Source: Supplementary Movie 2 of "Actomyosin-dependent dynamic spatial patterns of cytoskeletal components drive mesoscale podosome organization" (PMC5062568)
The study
The authors film fluorescent cytoskeletal proteins in immature dendritic cells grown from human blood monocytes. They study podosomes, micron-sized adhesive structures with a dense F-actin core that are grouped in clusters on the underside of the cell.

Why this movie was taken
It is part of the basic long-term description of podosome clusters, here on glass coverslips scratched with abrasive paper; a companion movie uses glass. No drug is mentioned. Cells express LifeAct, a probe that binds F-actin (the movie caption says LifeAct-RFP, the main text and figure legend say LifeAct-GFP). Left: LifeAct fluorescence, shown in grey. Right: transmitted light of the same field, which also shows the glass surface. Two examples are stacked, top and bottom; the bottom one is blank by the last frame. Epi-fluorescence microscope, 37 °C, one frame every 3 min, printed clock 00:00 to 07:27 h:m. Scale bars 10 µm, drawn separately for each example.

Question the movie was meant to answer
How are podosomes arranged over several hours in cells on a scratched surface, and does their arrangement bear any relation to the scratches?

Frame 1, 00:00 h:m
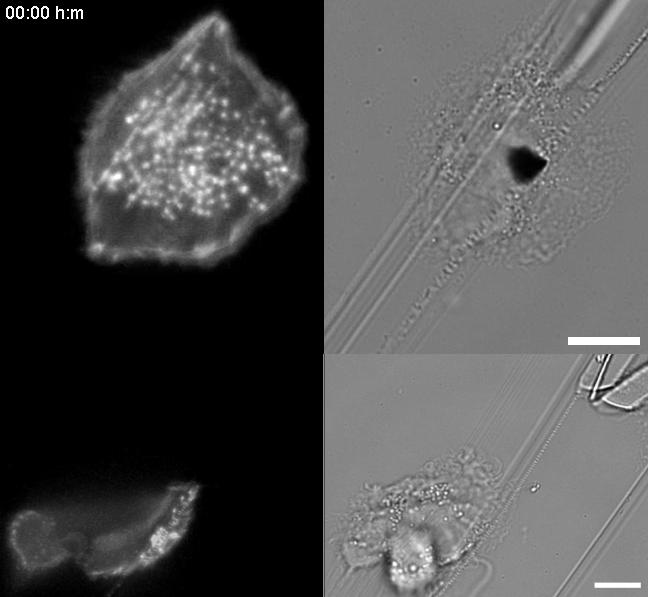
Each cell here is an immature dendritic cell gripping glass through podosomes. In a podosome, Arp2/3-nucleated actin forms a dense core that pushes on the substrate, while a surrounding ring of integrins, talin and vinculin holds on. Other work shows that actin filaments, with myosin IIA, link neighbouring podosomes into clusters, and that individual cores turn over within minutes, so a cluster can be rebuilt wherever new cores form. Dendritic cells are thought to use podosomes to probe stiffness and topography. The scratches offer grooves and edges, and the movie tests whether clusters settle along them over hours.

LifeAct reports F-actin, so the dots are podosome cores. The upper cell is well spread, about 30 µm across, with well over a hundred cores filling its middle; an actin-rich rim encloses them, separated by a core-poor zone. Scratches pass beneath it, and some cores on one flank already fall into rows roughly parallel to them, though others are scattered across unmarked glass.

The lower cell concentrates its podosomes in a narrow band that overlies a scratch. The rounded lobe beside it, perhaps another cell, shows cortical actin but no clear cores. One frame cannot say whether the scratch recruited or stabilised these podosomes, or whether the cell's edge merely lies there.

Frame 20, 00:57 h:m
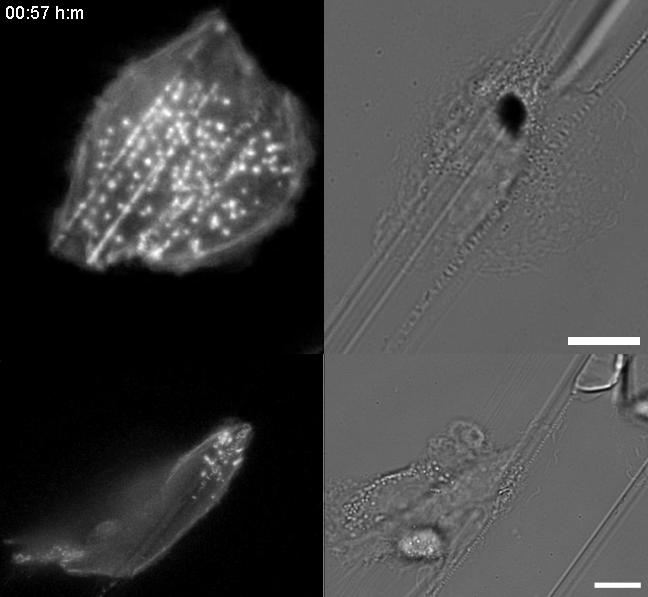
The upper cell is rebuilding its podosome cluster with the scratches as a guide. New cores occupy the formerly core-poor zone at one end, while the opposite tip loses most of its cores. Loose rows sharpen by 00:18, and by 00:57 two nearly continuous lines of F-actin match scratches in transmitted light, with the cell edge pushed into points where they leave the cell. Many round cores between these lines also fall on two further rows, about 1.5–2 µm apart and over fainter scratches, and several spots are reoccupied frame after frame. Cores beyond the scratches remain scattered, so the scratches bias placement without being required. Groove edges probably favour integrin engagement and local actin nucleation, or slow core loss. The nearly continuous lines could be crowded cores or actin bundles, and membrane folded into a groove could also add brightness.

The lower cell elongates along its scratch, its podosome-bearing tip advancing nearly 20 µm. Cores vanish from the rear of the band as others appear ahead, so the cluster probably moves by turnover. From about 00:39 a straight string of small F-actin dots, nearly parallel to the scratch, trails behind the tip, so the scratch may also place actin. The rear lobe, joined to the cell by a continuous edge, shrinks and fills with small dots. Scratch guidance now looks likelier than chance overlap, though migration direction and an unlabelled neighbour lying along one side may contribute.

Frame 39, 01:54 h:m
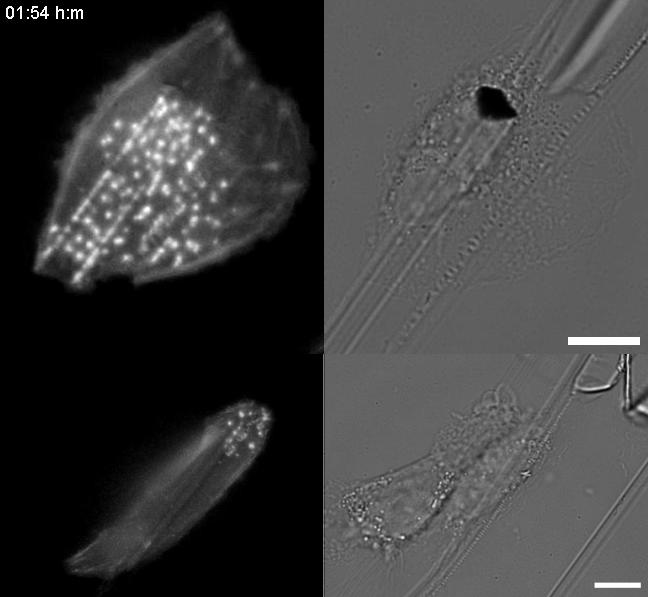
The upper cell dismantles the podosome cluster on one flank while keeping it along the scratches. From about 01:15, cores on the flank away from the two strongest rows crowd toward the edge and fuse into bright radial streaks. Between 01:45 and 01:54 nearly all cores in the flank's outer part vanish, leaving faint F-actin strands under membrane that is still spread; cores nearer the grooved edge of the cell remain. The lost cores lay mostly on glass beyond the scratches, whereas the number on and between the two main rows hardly changes. The speed suggests coordinated disassembly, perhaps after rising actomyosin tension or a local shift toward fibre-anchored adhesion; myosin is not labelled, so this is a guess. The edge points advance about 3.5 µm along the main grooves, whose lines look more beaded by 01:54, so crowded cores contribute to them. A third parallel row becomes dense by 01:15, beside a serrated scratch.

The lower cell becomes a spindle as its rear lobe retracts by about 01:06. Its tip advances only about 5 µm, slower than before. The spindle lies along the border with its unlabelled neighbour, roughly 10–15° off the scratch, so the neighbour may shape it as much as the groove. Most cores scatter across the rounded front, but the string of small dots behind them stays nearly parallel to the scratch.

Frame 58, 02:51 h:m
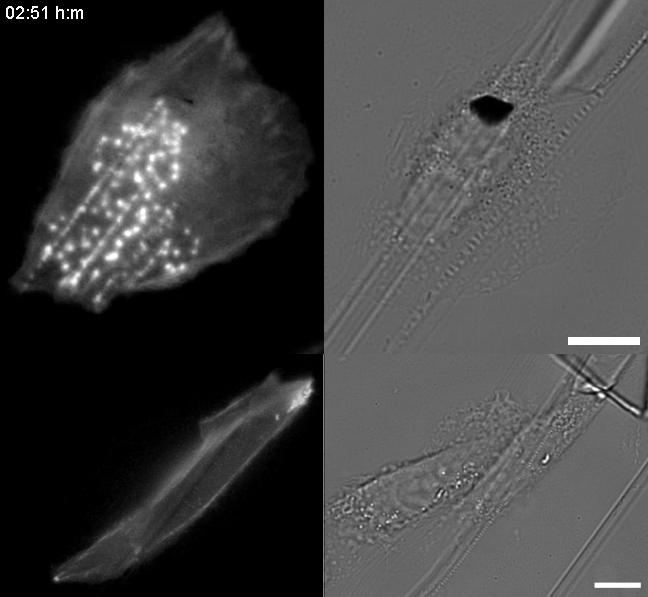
The upper cell keeps its podosomes over the scratches and goes on losing them elsewhere. Almost no cores return to the outer flank, and those left on the mostly unscratched glass beyond the scratches fall from about 26 to 10, so the cluster's border retreats toward the grooves; the number on and between the two main rows stays near 60 and the cell stays spread. Such selective loss argues against a general collapse of podosome assembly, though what stops assembly on the flank is unknown. The two main rows persist, and many round cores between them remain on their own rows, several sites staying occupied for an hour or more. In mouse dendritic cells, β2-integrin arrays outlast cores and can host new cores at the same site (PMC4179490), so a persistent adhesive scaffold on the groove is a plausible cause. The cell edge advances about 3 µm along the grooves and fills much of the notch between them. The rows alternate between smooth lines (02:03–02:24) and beads, so crowded cores and bundles may coexist.

The lower cell stretches to roughly 70 µm. Its tip advances about 11 µm, mostly before 02:24, while its rear also extends. The front forks between 02:06 and 02:12 as it reaches a damaged patch of glass, which may obstruct it. A string of fine dots nearly parallel to the scratch trails the fork until about 02:24; most separate cores then disappear, and F-actin concentrates at the leading point. That patch could be packed podosomes or a ruffle; cores are not resolved.

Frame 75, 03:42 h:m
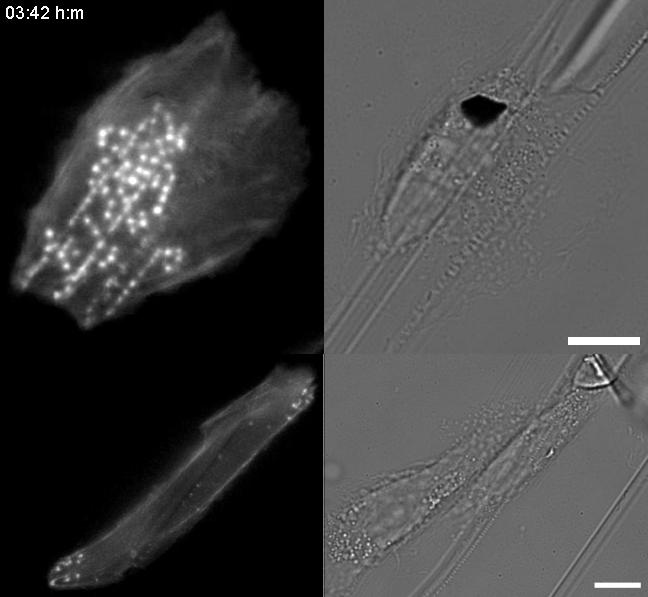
The upper cell keeps renewing its podosome cluster on a fixed scratch template. The two main F-actin rows stay in place, switching between smooth lines and beads within about 10 min. Many round cores between them keep to two rows of their own, and some sites remain occupied throughout, so the cluster is more stable here than its flickering lines suggest. The third row shifts outward along its groove and stands out by 03:42 as a clear string of cores, because the cores around it thin out and leave a gap to the main group. Grooves thus probably favour repeated core assembly at the same sites, although long-lived cores cannot be excluded at this sampling. The outer flank stays spread and core-free, but its faint cortical F-actin forms rungs about 1.2 µm apart that match the ticks of the serrated scratch; actin or draped membrane can therefore follow the relief without podosomes. The cell edge barely moves along the main grooves but advances 3–4 µm along the serrated scratch and the third row.

The lower cell stops advancing and becomes bipolar. Its leading patch resolves into separate cores, so podosomes probably contributed to it. From about 03:09–03:15, new cores also form at the opposite end, which broadens from a point to a blunt tip. This end may be turning from a trailing tail into a second adhesive front, perhaps because the cell is preparing to reverse or because its front has met the damaged glass.

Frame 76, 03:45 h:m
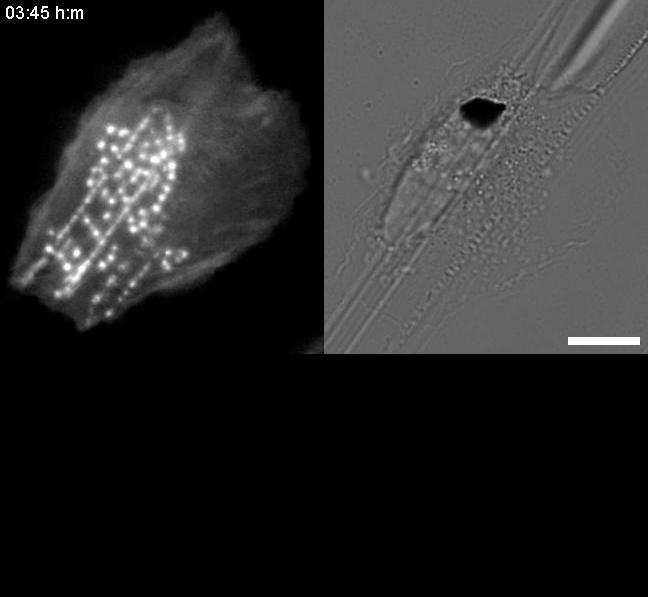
The upper cell redraws its actin along the grooves within one 3 min interval while its outline stays put. The two main rows change from beads at 03:42 to narrow, nearly continuous F-actin lines, one running about 20 µm into the middle of the cluster. The other seems to continue, with gaps, as a short line of F-actin near the cluster's far end. Cores between the rows stay separate and many shift only slightly, so the change is strongest on the grooves. Actin may fill in between crowded cores or bundle along the groove, but a small focus shift could also make a groove look smoother, so these switches are weak evidence of turnover by themselves. The third row persists, and the emptied flank remains spread without cores.

The lower recording ends after 03:42; its blank panels say nothing about the cell's fate, so the suggested reversal along its scratch remains untested.

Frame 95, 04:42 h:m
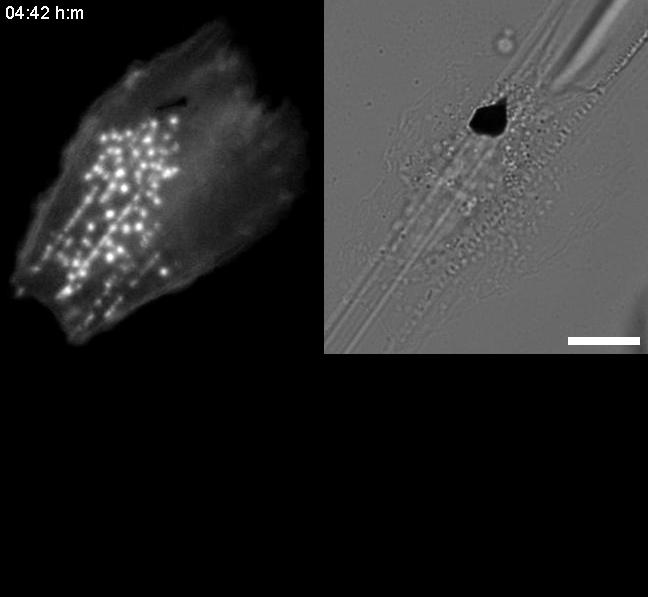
The upper cell keeps its podosome cluster on the same grooves for another hour. The two main rows hold position at every look, far longer than core lifetimes of about 3 min reported in mouse dendritic cells (PMC4179490), which supports repeated assembly at favoured sites. The main rows are mostly narrow lines of fine, tightly spaced F-actin dots that change from frame to frame, while neighbouring cores stay round and sharp, so focus alone explains the lines poorly; the groove probably packs small cores together, perhaps with linking filaments. Many of the round cores lie on their own two rows between the lines and return to the same spots over 30 min or more, so they too seem anchored to fainter scratches. Core number still slips, from about 125 to 115, mainly as the last cores beyond the scratches disappear.

The third row weakens late: the small core group at its inner end persists to 04:33, then falls to essentially one core by 04:42. At the edge, one groove-aligned point advances about 2 µm, while F-actin fades behind the other and the margin between them becomes concave. The outer flank, still core-free apart from faint actin rungs over the serrated scratch, grows ragged and notched near the opposite tip, hinting at weaker protrusion or local retraction.

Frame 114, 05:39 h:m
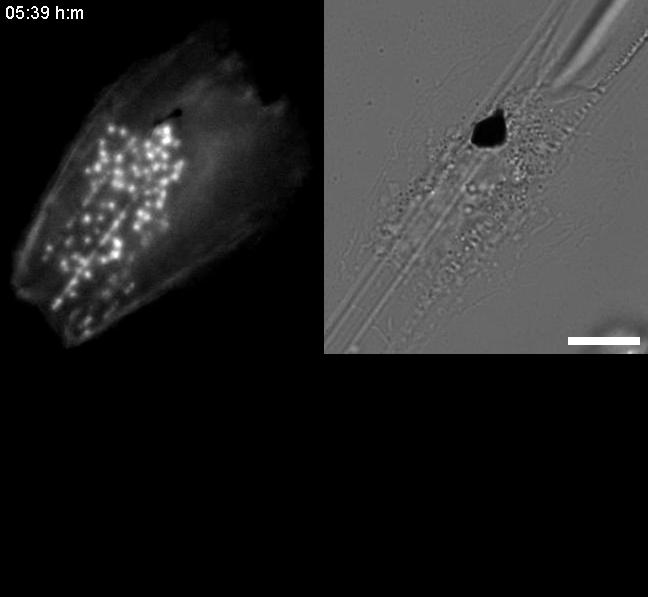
The upper cell keeps both main grooves occupied while its total podosome number drifts down to about 95, roughly half of that at the start, although its spread area has not shrunk. One main row dims from about 05:30 and by 05:39 is a string of small, faint dots still covering about 11 µm; cores there are weaker or fewer, but the groove is not abandoned. A groove therefore sets where actin gathers more firmly than how much; supply of actin or nucleators, or local tension, could set the amount. The other row persists in segments, and its outer end builds about 2 µm toward the cell edge. Round cores line up beside it, forming the cluster's border with the emptied flank.

The third row keeps weakening: its last bright inner core is gone by 05:21, leaving mainly small, dim dots near the edge. Cores meanwhile crowd at the cluster's inner end, showing rearrangement rather than general collapse. The edge points barely advance. The outer flank, almost core-free for nearly four hours, remains spread, so membrane spreading there does not require podosomes.

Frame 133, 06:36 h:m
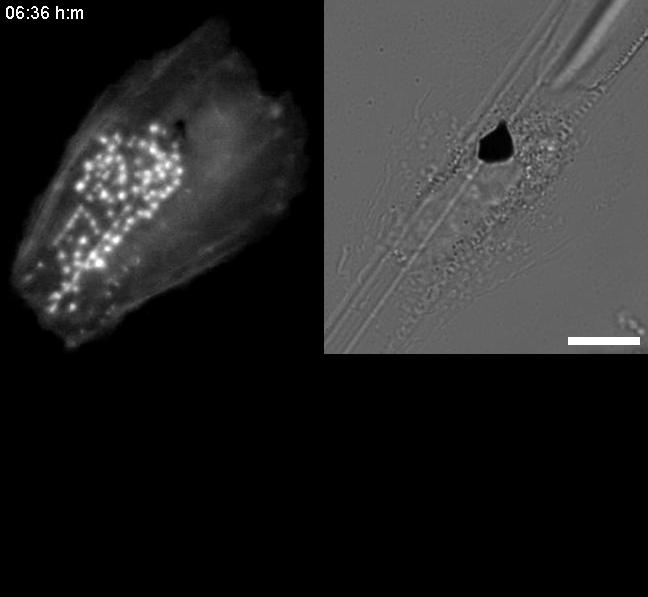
The upper cell keeps the same grooves in use while the strength of each row fluctuates. The row that had dimmed at 05:39 brightens again by 05:48 and tightens into a finer line by 06:06; its bright stretch then shortens to about 6–7 µm by 06:36, with fainter dots continuing along the groove. The position stays fixed while the amount of actin changes, which favours a groove that stays attractive; the cause of the fluctuation is unknown. The other main row peaks as a nearly continuous line between 05:48 and 06:06, its outer end gaining about 2 µm, then splits into separate cores and loses about half that gain. Round cores remain lined up alongside it, at the cluster's border with the emptied flank, and between the two lines many still sit on their own rows.

The third row is nearly lost, leaving a few dim dots, so the cluster has narrowed onto the two main grooves and the finely scratched glass between them. F-actin strands brighten along the margin opposite the emptied flank, probably bundles bearing tension. The flank's margin grows ragged, especially around 06:27, and the flank remains nearly free of cores, but it has not collapsed.

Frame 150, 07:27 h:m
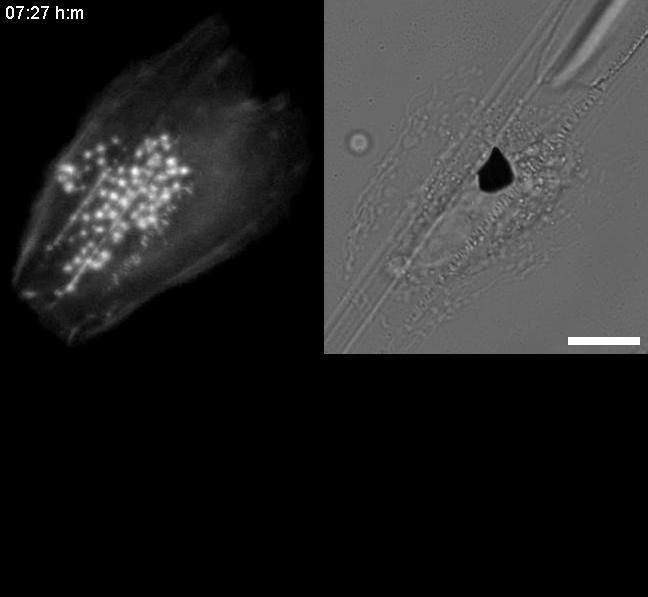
The upper cell ends the film with its podosome cluster still organised by the same two grooves. The row whose bright stretch had shortened breaks into scattered cores around 07:00, then is again a narrow, nearly continuous F-actin line of about 12 µm at 07:27. The other main row persists in pieces, but its outermost cores disappear and leave a fine line ending about 3 µm farther back. Round cores now flank it on both sides, pushing the inner border 1–2 µm into the emptied flank. The short F-actin streaks that strengthen there from about 06:48 lie crosswise along the serrated scratch, about 1 µm apart, so they probably trace its ridges rather than form loose new cores. From about 06:48 a small core group also forms at the opposite margin, away from any visible groove, so the cluster's narrowing onto two grooves was temporary.

The outer flank stays spread and nearly core-free, though its end notch deepens. A particle on the cell moves about 3 µm along the groove axis and 2 µm toward the emptied flank, with a similar shift of the probable nuclear region, suggesting that the cell body repositions.

Over seven hours, the scratches bias where cores repeatedly assemble, without being required for podosomes; the molecular cue remains unresolved.

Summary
Immature dendritic cells grip and probably probe glass through podosomes, whose F-actin cores LifeAct reports; other work shows that cores last only minutes (about 3 min in mouse dendritic cells, PMC4179490) while clusters persist. At 00:00 the upper cell has nearly 200 cores, some already in loose rows. By 00:57 two lines of F-actin and two rows of round cores between them match scratches. Between 01:45 and 01:54 it clears nearly all cores from the outer part of one flank, on mostly unscratched glass; the rest there thin out until about 04:42, while the flank stays spread. Total core number roughly halves, but cores on and between the main rows fall only slightly. The two main rows keep their position to 07:27, switching between beads and fine lines and varying in strength. A third row is dense by 01:15, stands alone at 03:42, then fades. The pattern probably reflects repeated core assembly at favoured sites. The lower cell becomes a long spindle with cores at its advancing tip, stops, and gains cores at its opposite end from about 03:09–03:15. Its recording ends after 03:42, leaving its later behaviour unknown.

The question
The movie answers largely for the upper cell. Podosomes stay clustered for hours, and their arrangement follows the scratches: core positions concentrate on the same parallel rows from 00:00 to 07:27. The companion cells on plain glass show no such lasting straight rows, and other cells on scratched glass show similar lines. Scratches are not required, because many cores lie beyond them early on and an off-groove group forms from about 06:48. Nor are they sufficient, because the third row and the far ends of the main rows empty although their scratches remain. In the lower cell, the first band overlies a scratch and a string of small dots stays nearly parallel to it, but most cores scatter across the tip; the spindle itself lies roughly 10–15° off the scratch, along an unlabelled neighbour, so its shape is weak evidence for guidance. Two cells and 3 min sampling cannot establish frequency, core lifetime or molecular cause.

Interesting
1. The upper cell loses cores mainly from glass beyond the scratches, the outer flank emptying in about 10 min (01:45–01:54), and stays spread there for over five hours. Grooves may protect podosomes when the cell reduces them. On plain glass, clusters also vanish from areas that stay spread, so no special block is needed. The loss is clear; the cause is a guess. Image myosin IIA, vinculin and RhoA activity while locally changing contractility, in cells half on grooves.

2. Round cores between the main lines reoccupy the same sites for an hour or more: about 30–45% of them have a core within 0.4 µm 30 min later, against 8–17% beyond the scratches until 05:39. The main lines flicker instead between beads and fine lines. A long-lived integrin scaffold could hold the sites. I am fairly sure of the fixed sites; whether cores persist or re-form is open. Use faster imaging with β2 integrin and vinculin markers.

3. In the emptied flank, faint F-actin rungs about 1.2 µm apart match the ticks of a serrated scratch, without podosomes. Cortical actin may follow relief on its own, but draped membrane or light bent by the scratch could give the same pattern. Compare with a membrane dye on ridges of defined depth.

